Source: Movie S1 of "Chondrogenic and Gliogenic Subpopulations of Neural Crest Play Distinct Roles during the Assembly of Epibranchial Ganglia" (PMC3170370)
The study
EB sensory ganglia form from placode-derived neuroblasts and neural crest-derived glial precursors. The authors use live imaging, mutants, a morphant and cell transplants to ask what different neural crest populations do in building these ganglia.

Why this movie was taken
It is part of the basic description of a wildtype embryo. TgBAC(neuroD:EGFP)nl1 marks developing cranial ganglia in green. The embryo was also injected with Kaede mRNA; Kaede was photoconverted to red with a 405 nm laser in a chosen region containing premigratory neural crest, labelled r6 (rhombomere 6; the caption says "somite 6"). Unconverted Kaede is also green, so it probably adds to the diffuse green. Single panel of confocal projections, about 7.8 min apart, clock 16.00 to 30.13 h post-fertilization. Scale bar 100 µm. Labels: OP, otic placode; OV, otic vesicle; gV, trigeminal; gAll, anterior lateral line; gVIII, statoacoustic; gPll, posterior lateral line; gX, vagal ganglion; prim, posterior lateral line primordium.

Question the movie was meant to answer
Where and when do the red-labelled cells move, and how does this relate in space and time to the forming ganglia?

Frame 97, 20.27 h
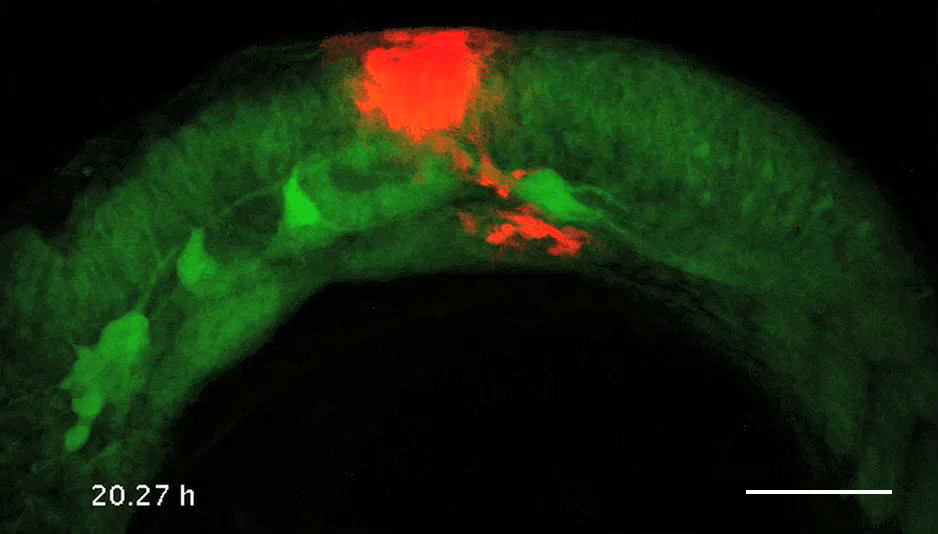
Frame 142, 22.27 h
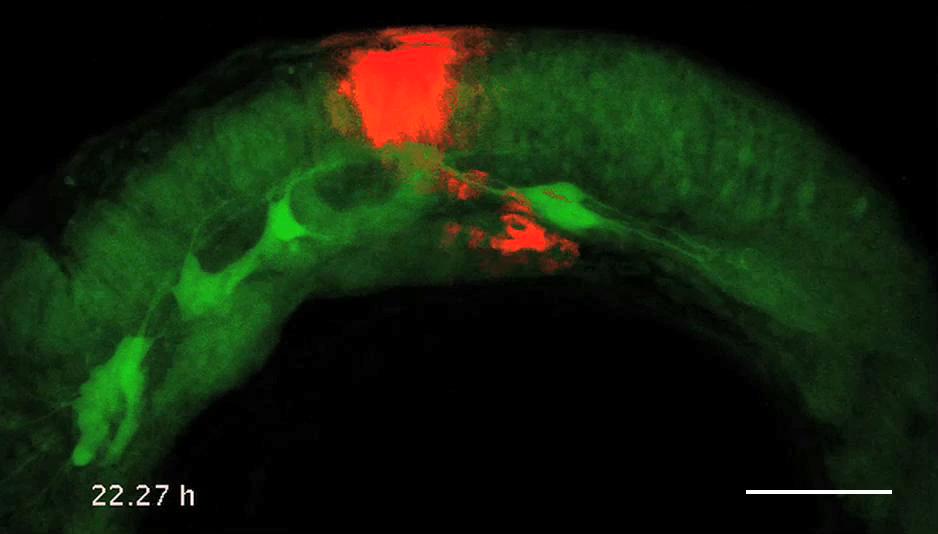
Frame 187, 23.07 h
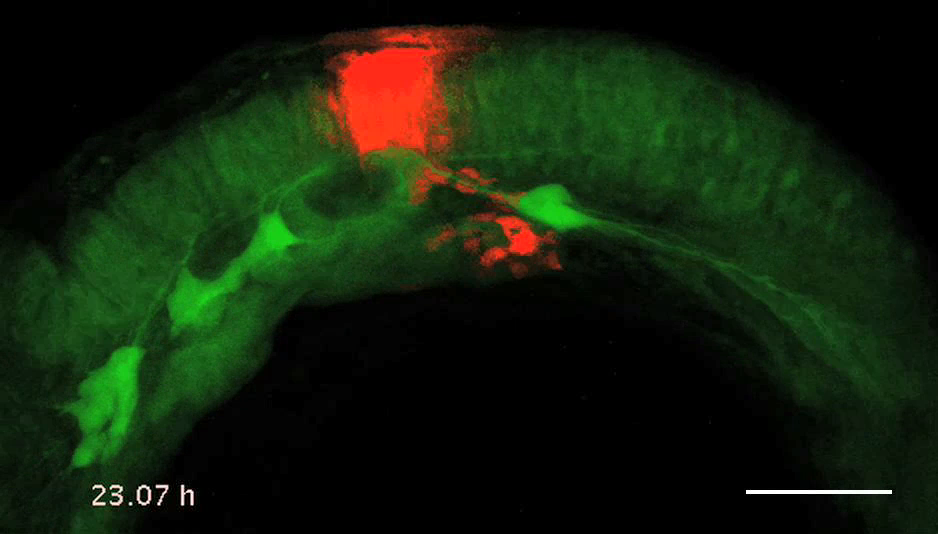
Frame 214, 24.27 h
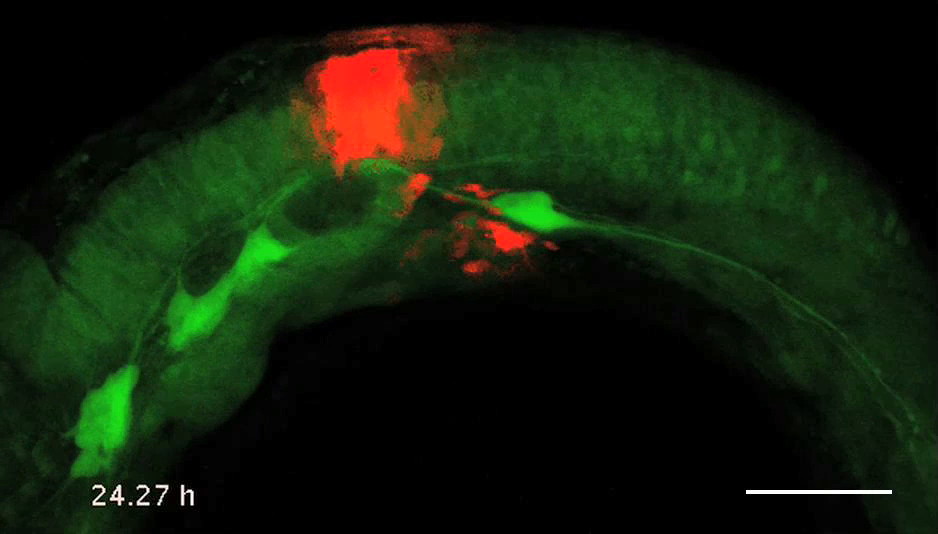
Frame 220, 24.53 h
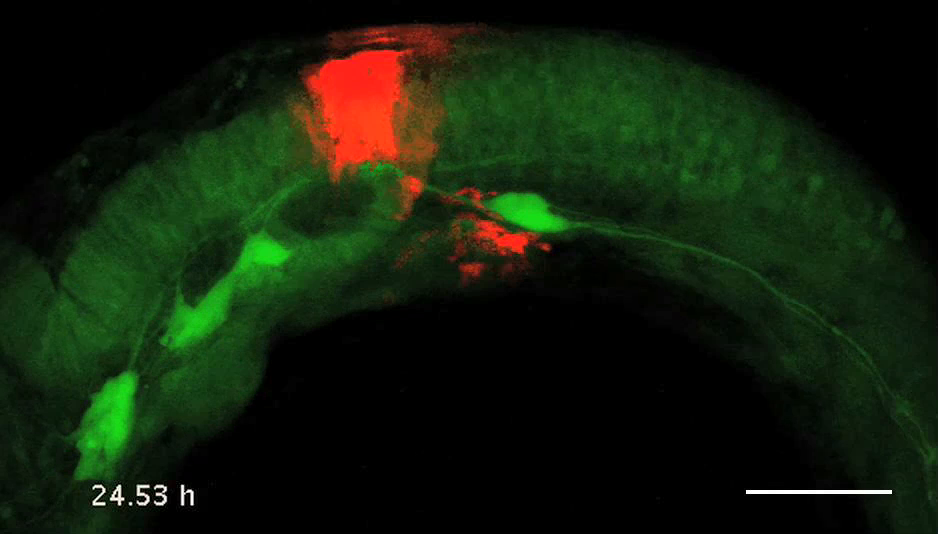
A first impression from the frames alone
Dividing crest leaves a crest-free gap hours before the vagal neuroD band appears in it. Frames: by about 20.3 h the converted stream has split into an upper group on the root and a lower ventral group, with a wedge largely free of converted signal between them. From about 28.0 h the dim neuroD-positive band that becomes gX tapers through this wedge toward the otic vesicle, and at the end sparse converted cells line its ventral edge. Established: in chick and mouse, crest forms corridors for placodal neuroblasts (PMC3866233, cited in my notes). Inference: crest geometry could set the path or site of vagal assembly well before neuroD is visible. Against this, unconverted crest may fill the gap unseen, and projection merges depths. The notes give the order of arrival but not this match of shape.

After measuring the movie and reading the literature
Vagal band forms beneath a lasting dark gap
In one zebrafish embryo, labelled neural crest splits into an upper and a lower group with a gap between them, but the vagal nerve ganglion later lies along the floor of that gap rather than filling it, and a dark wedge is still there in all 15 of the last images.

The first reader saw labelled crest divide by about 20 h, leaving a wedge, and proposed that the vagal ganglion later grows through it. The deciding tests, a pan-crest reporter in z-stacks and removal of one crest group in this setting, cannot be run here. What follows is one embryo, projected.

The split is real. In 73 images aligned to the posterior lateral line ganglion (gPll) and its root, 20-35 um in front of gPll at 20-21 h, labelled crest fills 84% of a zone just below the root, 3-4% of the next 12 um, and 74% of a deeper zone. But the gap is not a lasting clean corridor: near gPll it is 93% occupied at 22.5-24 h, and the red channel shows a U around the underside of gPll.

The match with the vagal band fails. From 28 h, all 15 images in each of three windows show a dark stripe above a separate green ridge; in front, the stripe lies 8 um and the ridge 26 um below the root. The wedge has background-level green (28, band 46, background 31). By eye it is a dark triangle with the band as its floor.

The evidence is not all one way. The early gap was deeper than the late wedge: 43% of the band's footprint falls inside the 20-21 h gap, against 55% of the wedge's, and the two are equal at 22.5-24 h. Red under the future band exceeds red under the future wedge in 7/7 images at first and 15/15 at 24-26 h, but only 6/10 and 7/11 between, and the excess depends on alignment. So the band covers former gap and former crest alike; the gap does not predict it.

By eye, a neuroD-free window also lies above the vagal ganglion in wildtype S2 and prdm1a S3, one embryo each, without crest label.

The likeliest account, about 70%, is sorting of one stream into a dorsal group and a ventral branchial group, fitting the paper's foxd3 and dlx2a sections, with the ganglion condensing at the dorsal side of the ventral group. Fates, wedge contents and cause are untested. The paper's genetics argue against a need for glial crest in assembly: sox10 mutants condense normally at first, and sox10-/- crest rescues (4 of 23).

The order of arrival is in the paper, and zebrafish placodes in corridor-like structures at 26 h were described in PMC3866233. Little is left as new.

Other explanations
1. Crest-free gap prefigures the path or site of the vagal band (the reader): about 8%. For: a gap exists early and 31% of its area later lies under the band. Against: 54% lies under the wedge that stays dark; separate wedge and band in 15/15 late images; the gap is bridged near gPll by 22.5-24 h; sox10 mutants, which lack gliogenic crest, have normal early condensation and segmentation (Fig 2L), and sox10-/- donor crest rescues prdm1a ganglia as often as wildtype (4 of 23, 17%, against 15%), so the upper, glial group seems dispensable for assembly (if it is glial, inferred).
2. Neuroblasts use fine channels inside the lower crest: about 25%, compatible with the best explanation. For: red islands with green between at frames 283-322; loss of chondrogenic crest alters ganglion shape. Against: a projection cannot show channels.
3. The gap is partly unlabelled crest or merged depth: about 30%. For: limited converted region. Against: wedge green is near background (28 against 31).
4. Fading of red makes the gap: applies after about 26 h (8-fold fall) but not at 20-21 h.

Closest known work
PMC3170370 (source, opened): same movie; order of arrival, dorsal and ventral crest markers, need for chondrogenic but not glial crest. No gap analysis.
PMC3866233 (McCarroll and Nechiporuk 2013, opened in part; figures not viewable): legend of Fig S3F describes 26 hpf sox10:mRFP x foxi1:d2EGFP zebrafish with mature placodes assembling within corridor-like structures. Same: crest around placode cells before ganglia form, in zebrafish. Differs: placode, not this wedge.
PMC3742142 (Freter 2013, chick and mouse): tried, not available; known only through the 2013 paper's summary and reference list.
Left as new: only a descriptive point, that a dark wedge persists above the band in this embryo.

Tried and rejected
My earlier stronger reading, that the band forms mostly where crest had been: dropped, because 43% of its footprint lies in the 20-21 h gap and the red excess depends on alignment. Treating the late wedge as the band itself: rejected (15/15). Dating neuroD onset before 28 h: not reliable, since the same ridge measure fires at 20-22 h. Calling the wedge a vein: no evidence found. S5: too late.

